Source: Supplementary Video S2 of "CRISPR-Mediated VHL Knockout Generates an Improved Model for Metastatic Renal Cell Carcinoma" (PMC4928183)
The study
The authors use lentiviral CRISPR/Cas9 to disrupt the tumour suppressor gene VHL in RENCA cells, a mouse renal carcinoma line with wild-type VHL, and study the effects on the cells in culture and on tumours in mice. VHL normally marks hypoxia-inducible factors for degradation.

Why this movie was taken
It shows the VHL-knockout line (called RVN, made with two guide RNAs against VHL) growing in culture. A companion movie shows the control line (RC, guides against Renilla luciferase). This is a single panel of 10X phase contrast with no fluorescent marker shown; bright and dark tones are optical contrast, not a reporter. One image every 15 min for 18 h (73 frames). No scale bar or clock is printed.

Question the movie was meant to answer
What shape do VHL-knockout cells have, how do they contact one another, and how do they behave over 18 h?

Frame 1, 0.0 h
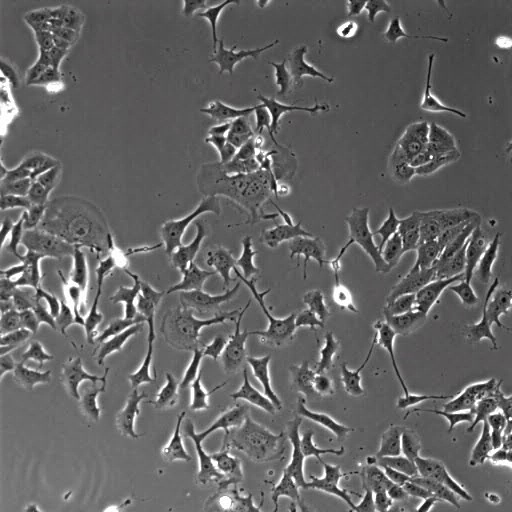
These are RENCA cells, a mouse renal carcinoma line of epithelial origin, edited to disrupt VHL. VHL protein is the substrate-recognition part of a ubiquitin ligase that binds oxygen-dependently hydroxylated HIF-α and sends it to the proteasome. Without it, HIF should stay active even in normal oxygen. In two of three human renal carcinoma lines tested, cells without working VHL are fibroblast-like and cells given it back are epithelial, and lowering HIF-2α alone does not restore that form (PMC2722669). The movie tests whether these cells hold together or disperse, though without a label neither HIF nor junction proteins can be read directly.

At the start the population is mixed. Most cells are spindle-shaped or stellate, set apart or touching only at their tips, and several draw out thin processes many times longer than wide, as the cells in the close-up do. Such tethers could be protrusions or tails left by migrating cells; one frame cannot say which. Other cells still form compact islands with closely apposed borders and smooth outer edges, so cohesion is not lost everywhere. Incomplete editing or local density might explain this mixture. A few very large, thinly spread cells may be polyploid or senescent, but size alone cannot say. The scattered rounded, refractile cells are weakly attached, either dividing or dying. Open substrate leaves room for migration.

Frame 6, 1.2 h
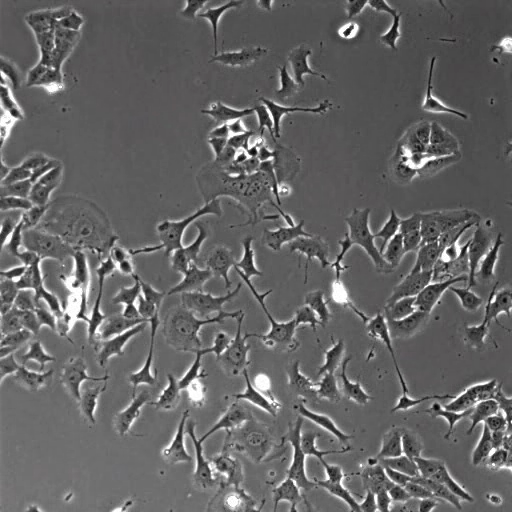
Several cells are dividing, and others are remodelling or letting go of their long processes, while the islands largely keep their outlines. In the sparse central area, a spindle cell pulls in and rounds within about 15 min, elongates by 0.8 h and looks irregular by 1.2 h. This is probably mitosis moving into cytokinesis, though separate daughters are not yet clear and death remains possible. A neighbour rounds by 0.8 h and stays round. The refractile cell beside the large flat cell has become two small, spreading bodies, so it was probably dividing.

Near the top edge, a cell leaves its long process behind as a detached strand, and another cell lower down loses its tether to a neighbour. At least some tethers are therefore trailing tails, stretched when the rear adhesions release slowly, probably as actomyosin pulls the body forward. Within the islands, a few cells turn bright and open gaps at their borders. This could be contraction, mitotic rounding or loosening junctions; no cell has left an island yet.

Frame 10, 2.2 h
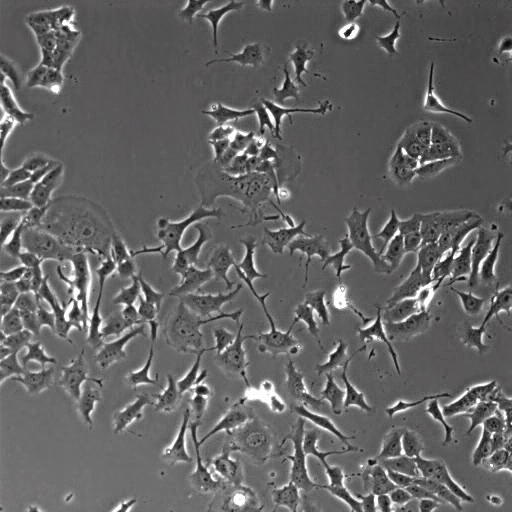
Cell contacts are being made and lost in different places rather than dissolving everywhere. Below the large island on the right, the tether between a stellate cell and a small neighbour parts between 1.5 and 1.8 h. The stellate cell then slowly shortens its straight process, while the neighbour is left as a spindle whose rear tip barely reaches the adjacent cluster. Pulling from both ends probably overcame a weak tip contact. Near the top, another cell narrows its rear into a long tail behind a broad front, polarising before it has travelled far.

The two small islands, by contrast, close most of their bright gaps, so their earlier opening was at least partly reversible contraction or rounding. The large right-hand island still separates along a strip of elongated cells.

In the lower centre, one rounded cell has become two small apposed bodies, probably daughters. Beside the other rounded cell, a spindle collapses within 15 min, by 1.5 h, still holding processes on its neighbours. The irregular bright cluster there is therefore two neighbouring cells, probably both in mitosis, though death is not excluded. The bright cell strung between two processes stays rounded and undivided, its fate open.

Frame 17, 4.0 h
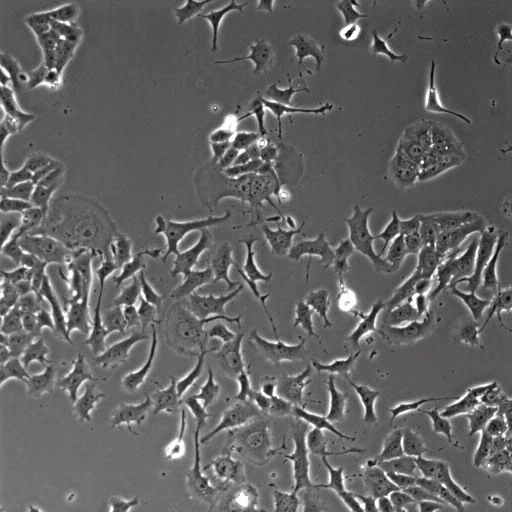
The cells repeatedly round, respread and repolarise, which renews single spindles without breaking up the islands. The two bright neighbours in the lower centre flatten by about 3.0 h into four small, dark bodies that spread, as expected if both divided. One of them lies along a process that its mother had kept while round. A bright rounded cell in the large right-hand island also gives way to small flattening bodies by 3.5 h, probably daughters; mitotic rounding may therefore explain part of its gaps. Two spindle cells, beside the central cluster and in the lower left, newly round, the latter within 15 min and still holding a long process. The bright strung cell becomes rounder but stays undivided.

Below the large island, the stellate cell draws in its long process over about 45 min and becomes a compact spindle. A central neighbour loses its side tethers and broadens into a crescent, keeping one thin link. Meanwhile the small right-hand island closes its gaps and flattens, so its cells can still re-form close contacts.

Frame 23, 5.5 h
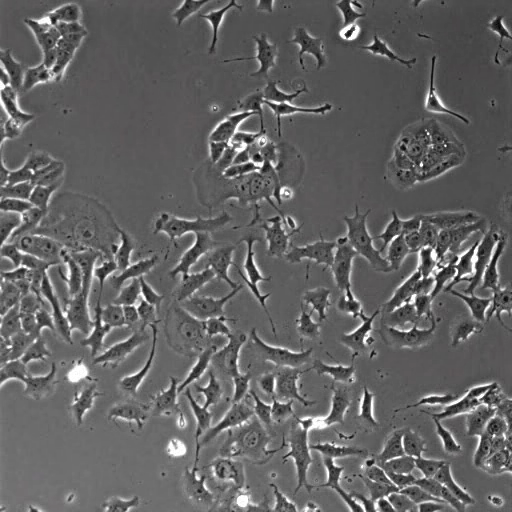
Division and contact remodelling continue together, and a dividing cell can keep its links to neighbours. Below the large right-hand island, the bright strung cell stretches at 4.5 h and by 4.8 h has become an elongated cell spreading up along its old tether and a smaller body below, still linked to the spindle neighbour. They are probably unequally spread daughters. The cell that rounded on the central cluster flattens back against it by 4.5 h and shows a border across it by 5.5 h, so it probably divided too. Inside that cluster, another cell rounds at 4.2–4.8 h and smaller bodies take its place by 5.2 h, while the group stays together.

In the lower centre, a long spindle collapses into a bright body within about 15 min at 4.8 h, leaves part of its process as a detached strand, and stretches along its old axis by 5.2 h, which fits mitosis. A stellate cell at the left rounds by 5.0 h on fine retained fibres, probably by losing adhesion at mitotic entry, though death remains possible. The lower-left rounded cell loses its process but stays undivided.

Late on, cells in the large island abruptly narrow and widen their gaps, suggesting contraction or rounding, yet the group remains connected.

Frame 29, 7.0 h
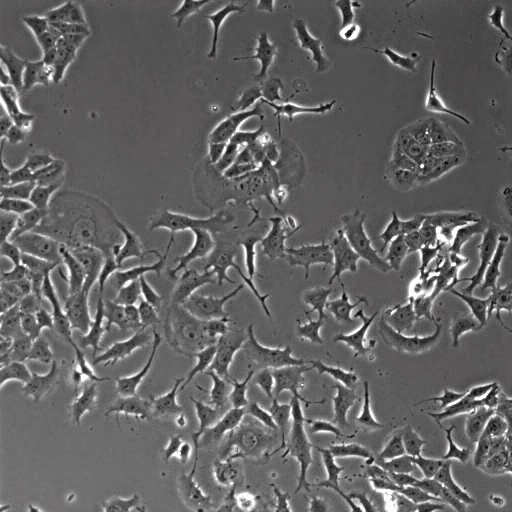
Several cells of the large right-hand island round up one after another, probably for mitosis, and open gaps at its core without dispersing it. Two round by 5.8 h. The one nearer the right edge turns irregular by 6.8 h and a dark flattening body appears there by 7.0 h, while another cell rounds at the island's lower-left side by 6.8–7.0 h. Cells between them are drawn into bright, narrow strands by 6.5 h. Actomyosin tension could add to this as rounding neighbours tug on the rest, and overlapping cells make daughters hard to count. Cells at the edges stay spread, and the broad crescent cell below keeps its front turned outward, held only by thin links. The small right-hand island stays closely joined.

Below the large island, the probable daughters spread apart, drawing their link to a thread that seems to part around 6.8–7.0 h, so division can also produce separated cells. Elsewhere, three rounded cells resolve as probable divisions. The collapsed lower-centre spindle shows two bodies by 5.8–6.2 h, joined only by a thread at 7.0 h. The rounded cell at the left becomes, by 6.8 h, a small dark body and a long cell lying along the fibres its mother had kept. The long-rounded lower-left cell becomes two adjoining bodies.

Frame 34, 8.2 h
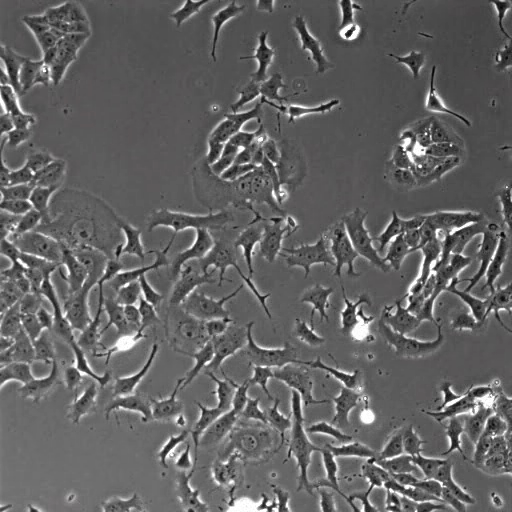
Mitotic rounding now probably opens gaps even in the most cohesive cells. In the small right-hand island, bright seams appear between cells at 7.2–7.5 h, one cell rounds at its centre by 7.8–8.0 h, and it breaks into irregular bright bodies at 8.2 h, suggesting cytokinesis, though daughters are not yet distinct. The neighbours keep the outer edge intact, so the loss of contact is local.

The large island's core relaxes: its rounded cells, the last of them still compact at 7.2–7.5 h, flatten by 7.8–8.0 h into a strip of narrow cells that still border an open gap. This fits cells leaving mitosis one after another better than lasting contraction of the whole core.

Among the spindles, one below that island collapses into a ball by 7.5 h, another further down by 7.8 h, and a third at the left shortens by 8.0–8.2 h while holding its processes. All may be entering mitosis, but none has visibly divided. The lower-left probable daughters spread into separate elongated cells, and near the top a polarised cell draws in its tail.

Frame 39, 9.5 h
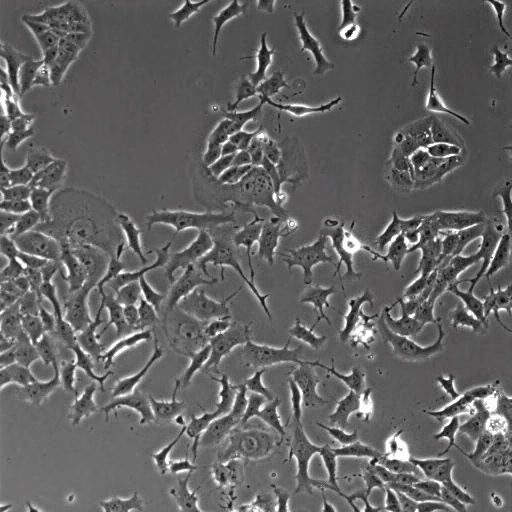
Rounding now leads to different outcomes in different cells. Below the large right-hand island, the spindle that had balled up blebs from about 8.5 h and is a cluster of bright bubbles by 9.5 h. Vigorous blebbing at cytokinesis and apoptosis look alike here, so its fate is open. The rounded cell further down lengthens against its neighbour without clear daughters. The contracted spindle at the left flattens by 9.2 h along both processes it had kept; whether it is one cell or two cannot yet be seen.

The large island's core spreads and closes much of its gap, so its cells regain close apposition. Beside it, a spindle narrows abruptly by 9.0 h and rounds by 9.2 h, keeping a process on the island: mitotic or contractile rounding need not break every contact. In the small island, the dividing cell resolves at 8.5 h into two dark bodies on either side of a bright gap, probably daughters, which flatten by 9.0 h. At 9.5 h a second cell beside them draws in and becomes outlined by bright seams, within an intact edge. In the cluster at the right edge a cell swells into a bubbly ball between 9.2 and 9.5 h, so death is possible there.

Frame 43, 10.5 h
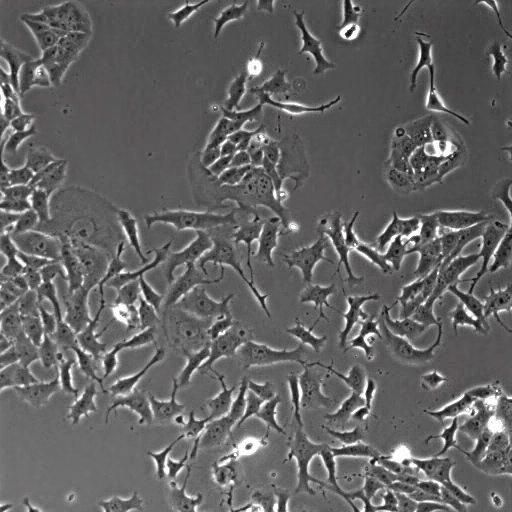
Several of the rounded cells now resolve as probable divisions, and their daughters respread as spindles. Below the large right-hand island, the blebbing cell flattens from 9.8 h into two small bodies with new processes, so its blebs fit cortical contractility at cytokinesis. The rounded cell further down likewise becomes a narrow spindle and a smaller body. At the left, the spindle that had contracted shows a body at each end by 10.2 h, joined by a thinning bridge. Beside the island, the rounded spindle stretches at 9.8 h, then appears as two elongated cells, one lying along the process it had kept, which may have guided respreading.

Others round up: a spindle atop the central cluster by 10.0 h and a cell in the left-hand mass by 10.2 h. A very large flat cell in the lower centre contracts within 30 min, leaving thin fibres. If this is mitosis, it was not senescent; collapse remains possible. In the small island, the cell outlined earlier rounds and shows a dark transverse band, perhaps a metaphase plate, while the outer edge holds. The bubbly cell at the right edge has instead shrunk to a compact bright ball without daughters, which favours death.

Near the top right, a stellate cell elongates to meet its neighbour's tip.

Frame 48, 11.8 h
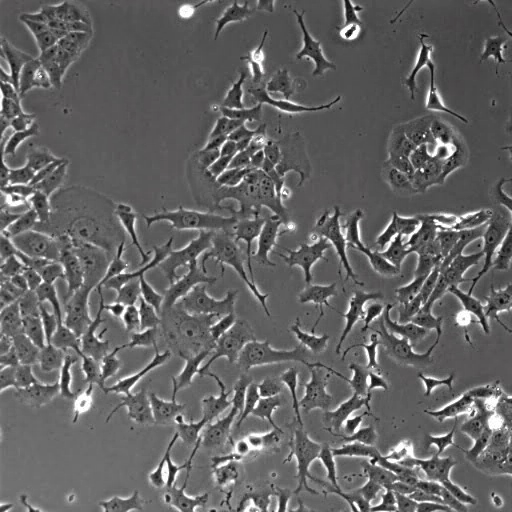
Several cells that had rounded now complete probable divisions, and daughters either stay joined or separate depending on their surroundings. The contracted large flat cell in the lower centre lengthens and becomes two adjoining bodies by 11.2 h, so mitosis is now favoured and senescence unlikely for this one. The spindle atop the central cluster becomes two-lobed by 10.8 h and starts to respread, still holding its old process. In the left-hand mass, the rounded cell flattens by 11.5 h into small cells still touching.

Below the large right-hand island, by contrast, the probable daughters part around 11.2–11.5 h; one draws out a long curved process, regaining the spindle form without a stable junction. At the left, the bridge between another pair thins to a beaded thread. In the small island, the banded cell resolves into separate bodies inside an intact edge, fitting cytokinesis.

Elsewhere, a stellate cell beside the large island rounds within 15 min, by 11.5 h, leaving a thin fibre. A cell along the island's upper edge narrows from 10.8 h and is round by 11.2 h, opening bright gaps around it; this is probably mitotic rounding, though contraction would look similar.

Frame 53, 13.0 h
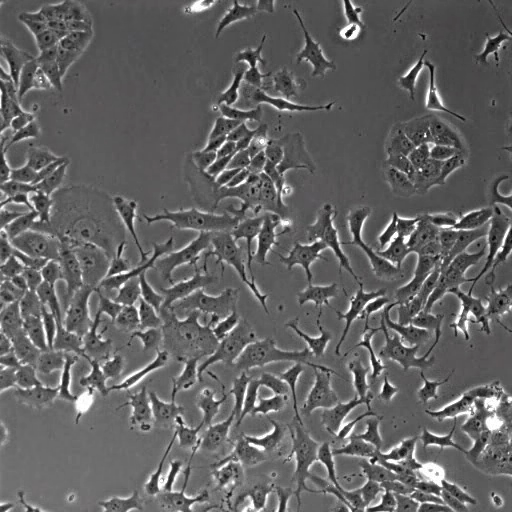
Most cells that were rounded at 11.8 h now regain adhesion, but the form they recover still depends on their surroundings. In the small right-hand island the bright bodies flatten over about an hour and the central gap closes. Cohesive cells there evidently restore close apposition after probable division. At the large island's upper edge, two dark, narrow bodies lie end to end by 12.0 h on either side of where a cell had rounded, so it probably divided along the border and its daughters stayed in line. In the lower centre, the contracted large cell's two probable daughters flatten by 12.0–12.5 h, strengthening the mitotic reading. Above the central cluster, a rounded cell gives way by about 12.2 h to two small, touching bodies that then spread. The rounded stellate cell beside the large island sends out several processes by 12.5 h, without clear daughters.

Among the spindles, contacts are exchanged: the cell with the curved process thins and loses its lower neighbour by about 12.8 h, while gaining fine links above. Near the top right, a spindle withdraws its upper tip from an old strand left on the dish but keeps touching its long-tailed neighbour. In the lower-right island, another cell rounds by 13.0 h.

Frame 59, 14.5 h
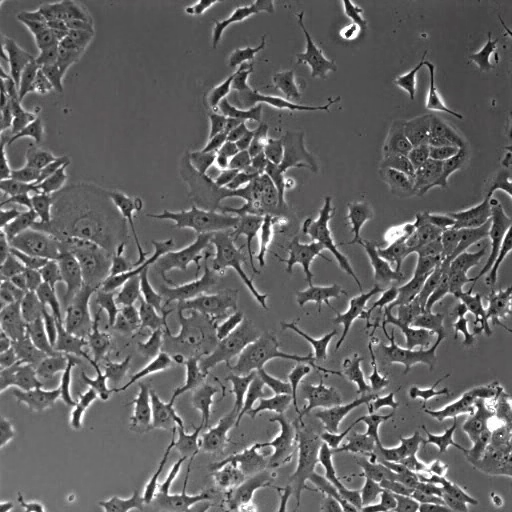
The cells keep cycling between rounding and respreading, while the spindles renew or break their contacts one at a time. At the upper-left edge of the large right-hand island, two narrow neighbours round together between 13.5 and 13.8 h into a bright, compact mass that stays rounded, probably in mitosis, though contraction remains possible. The stellate cell that had rounded beside this island has become two small dark bodies by 14.0–14.2 h, probably daughters. The lower-right island's rounded cell becomes lobed by 14.2 h and starts flattening, probably dividing. A bright cell at the lower left lengthens by 13.2 h along processes kept at both ends and is an end-to-end pair by 13.5 h, probably daughters.

In the central cluster, one cell rounds from 14.0 h and a gap opens beside it, so rounding loosens contacts here too. The small island stays closed.

Below the large island, a spindle's body withdraws from 13.8 h, leaving a long beaded thread, probably a retraction fibre. Nearby, one star-shaped cell elongates to touch a neighbour and another turns its long axis: these cells repolarise without travelling far.

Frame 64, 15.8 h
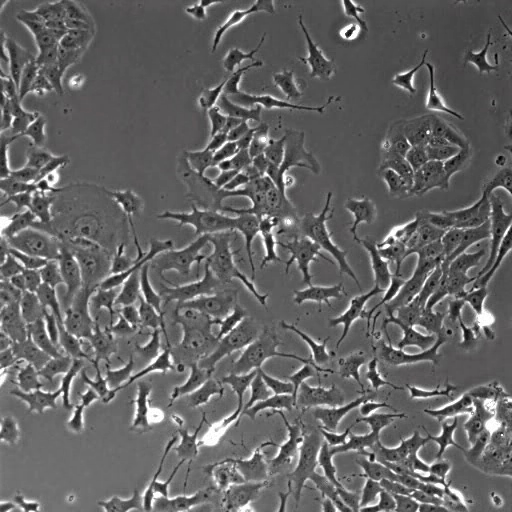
Rounding remains quick and local, and the retained processes seem to guide respreading. Just below the central cluster, a narrow bright cell becomes a ball by 14.8 h, turns irregular at 15.2 h and is two dark bodies in line by 15.5 h, the lower one lying along a process that had been kept. This is probably a completed division. In the lower centre, two spindles round between 14.8 and 15.2 h. One keeps a long process attached to cells above and begins to elongate by 15.8 h; the other leaves a fragment behind and stays round.

On the large right-hand island, the compact upper-left mass flattens into small bodies against its neighbours by 15.8 h, favouring division over renewed contraction. At the island's lower right, a cell that rounded at 14.8 h stays bright and ragged, its fate open. In the central cluster the rounded cell gives way to two small dark bodies by 15.2–15.5 h, probably daughters that stay against their neighbours, but a round gap of bare substrate remains beside them. The small island stays cohesive.

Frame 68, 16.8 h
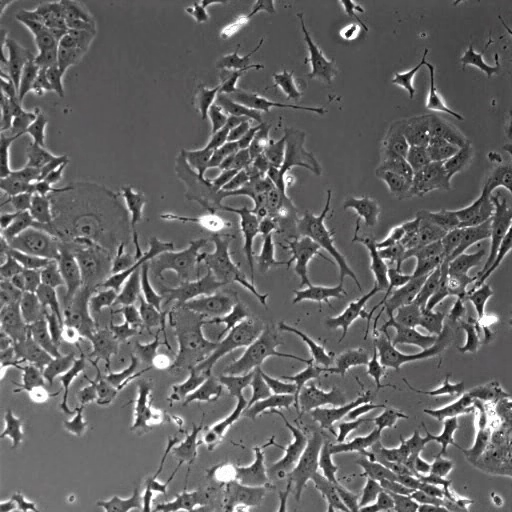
Spindle and stellate cells in several places round almost together, each going from spread to ball in 15–30 min, probably entering mitosis as adhesions are dismantled and the cortex stiffens. Below the central cluster, the long horizontal spindle narrows at 16.0 h and is bright and compact by 16.2 h, still holding a beaded process. In the left-hand mass, three more round by 16.2, 16.5 and 16.8 h, at least two on fine retained fibres, and a granular lower-centre cell gathers into a ball by 16.2 h. None of these has divided, so transient contraction or death remains possible.

Other cells are further on. Near the top, a spindle rounds by 16.0 h and becomes a narrow, elongated bright body by 16.8 h, perhaps at cytokinesis. The attached lower-centre cell resolves by 16.2 h into two adjoining bodies in line with the process it had kept, probably daughters; the one nearer the process lengthens along it.

On the large right-hand island, the upper-left bodies flatten into closely apposed cells, so these too regain contact after probable division. The small island stays closed.

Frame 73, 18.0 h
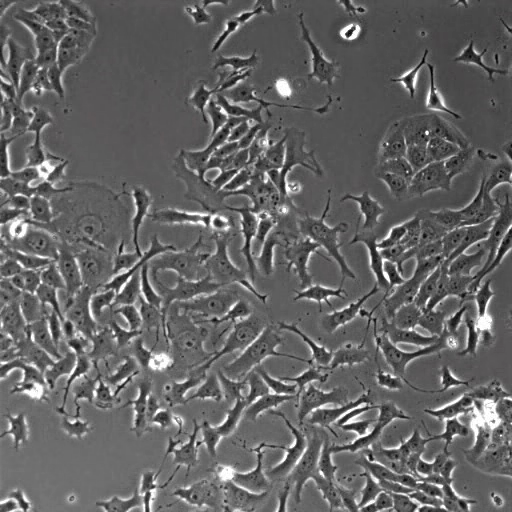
Several of the cells that rounded together now complete probable divisions, favouring mitosis over contraction or death for them. In the left-hand mass, one ball elongates at 17.0 h and becomes two small, dark bodies by 17.5 h, while another shows a dark body at one end by 17.5 h. Below the central cluster, the rounded spindle becomes two-lobed by 17.0–17.2 h; one probable daughter spreads along the retained process while the other stays compact. The narrow bright body near the top flattens into two thin spindles joined end to end. A third cell in the left-hand mass is still bright and blebs at 18.0 h, so cytokinesis or death remains possible. The granular lower-centre cell is still a ball, its fate open. A stellate cell above the central cluster newly rounds by 17.5 h.

Over 18 h, this VHL-edited line keeps isolated spindles and cohesive islands side by side and covers more of the dish, from about 55% to 72% of the field. In the companion control movie nearly all cells stay in compact islands from start to end, so the spindle form fits VHL loss, although one field of each line cannot prove the cause.

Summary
These VHL-edited renal carcinoma cells adhere to the dish and to each other with changing strength, so the population remakes its contacts while it grows. At 0 h, separate spindle and stellate cells lie beside compact islands. Spindles repeatedly lose tethers (1.2–2.2 h), leave retraction fibres (4.8 h, 13.8 h) and touch new neighbours. Cells throughout round up, usually within 15–30 min, probably as mitosis dismantles adhesions. Most of the rounded cells that can be followed resolve into probable daughters (1.2–7 h, 8.5–13.5 h, 14–18 h). Some stay unresolved, and one bubbling cell at the right edge (9.5 h) condenses to a ball that never respreads by 18 h, so it probably dies.

Islands open gaps mainly where their cells round, and usually close them again. Several cells of the large right-hand island round in turn at 5.8–7.5 h, and it regains close apposition by 9.5 h. In the small island one cell divides at 8.0–8.5 h and another at 10–12 h inside an intact outer edge; its central gap closes by 13 h. The central cluster keeps one bare gap from 14.2 to 18 h. Covered area rises from about 55% to 72% of the field, consistent with proliferation and spreading.

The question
The cells are mixed in shape: many are spindle-shaped or stellate with long processes, while others are polygonal and closely joined (0 h, 18 h). Spindles mostly meet at tips or thin links that are readily lost and replaced (1.5–1.8 h, 12.8 h). Island cells share long borders and mostly recover them after rounding (9.5 h, 13–14.5 h). The cells divide and repolarise, but most do not travel far, and no island disperses. In the companion control movie nearly all cells stay in compact, polygonal islands for 18 h, and their cells also brighten and open gaps, so the free spindles, not the rounding, set this line apart. In the scratch movies, the VHL-edited cells enter the gap as loose spindles and the control edge stays a continuous sheet. In human renal carcinoma lines, losing working VHL likewise gives a fibroblast-like form, through HIF and other routes (PMC2722669). This fits VHL loss as the cause, but one field of each line cannot prove it, and phase contrast reports neither VHL, HIF nor cadherin. The contrast with the control also supports the file match.

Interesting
Retained processes may hand the spindle shape to daughters. Mothers kept processes while round, and probable daughters lay along them (3.0, 4.8, 6.8, 9.2–10.5, 13.5, 15.5 and 17.5 h). In other cells, daughters are known to respread along retraction fibres into their mother's footprint (PMC7614879). Here this could preserve the spindle form through division. Confidence is moderate to high for the guidance and low for its importance; laser cutting of the processes would test it.

Spindle shape need not mean migration. One long-tailed cell above the small island shifts only a few pixels from 0 to 18 h and keeps almost the same shape, while its neighbours move; from about 10.5 h a neighbour stays in contact with its tip. It may be stably anchored or quiescent. The observation is firm for this cell, but how common it is remains unknown; tracking many cells with a cell-cycle reporter and adhesion staining would tell.

Very large flat cells may differ in cycling. The one in the lower centre rounded by 10.2 h and probably divided by 11.2 h, whereas the one beside the left-hand mass stayed spread with one large nucleus for 18 h. Some may be cycling polyploid cells and others arrested, but confidence is low. DNA-content imaging, EdU and senescence markers would test this.

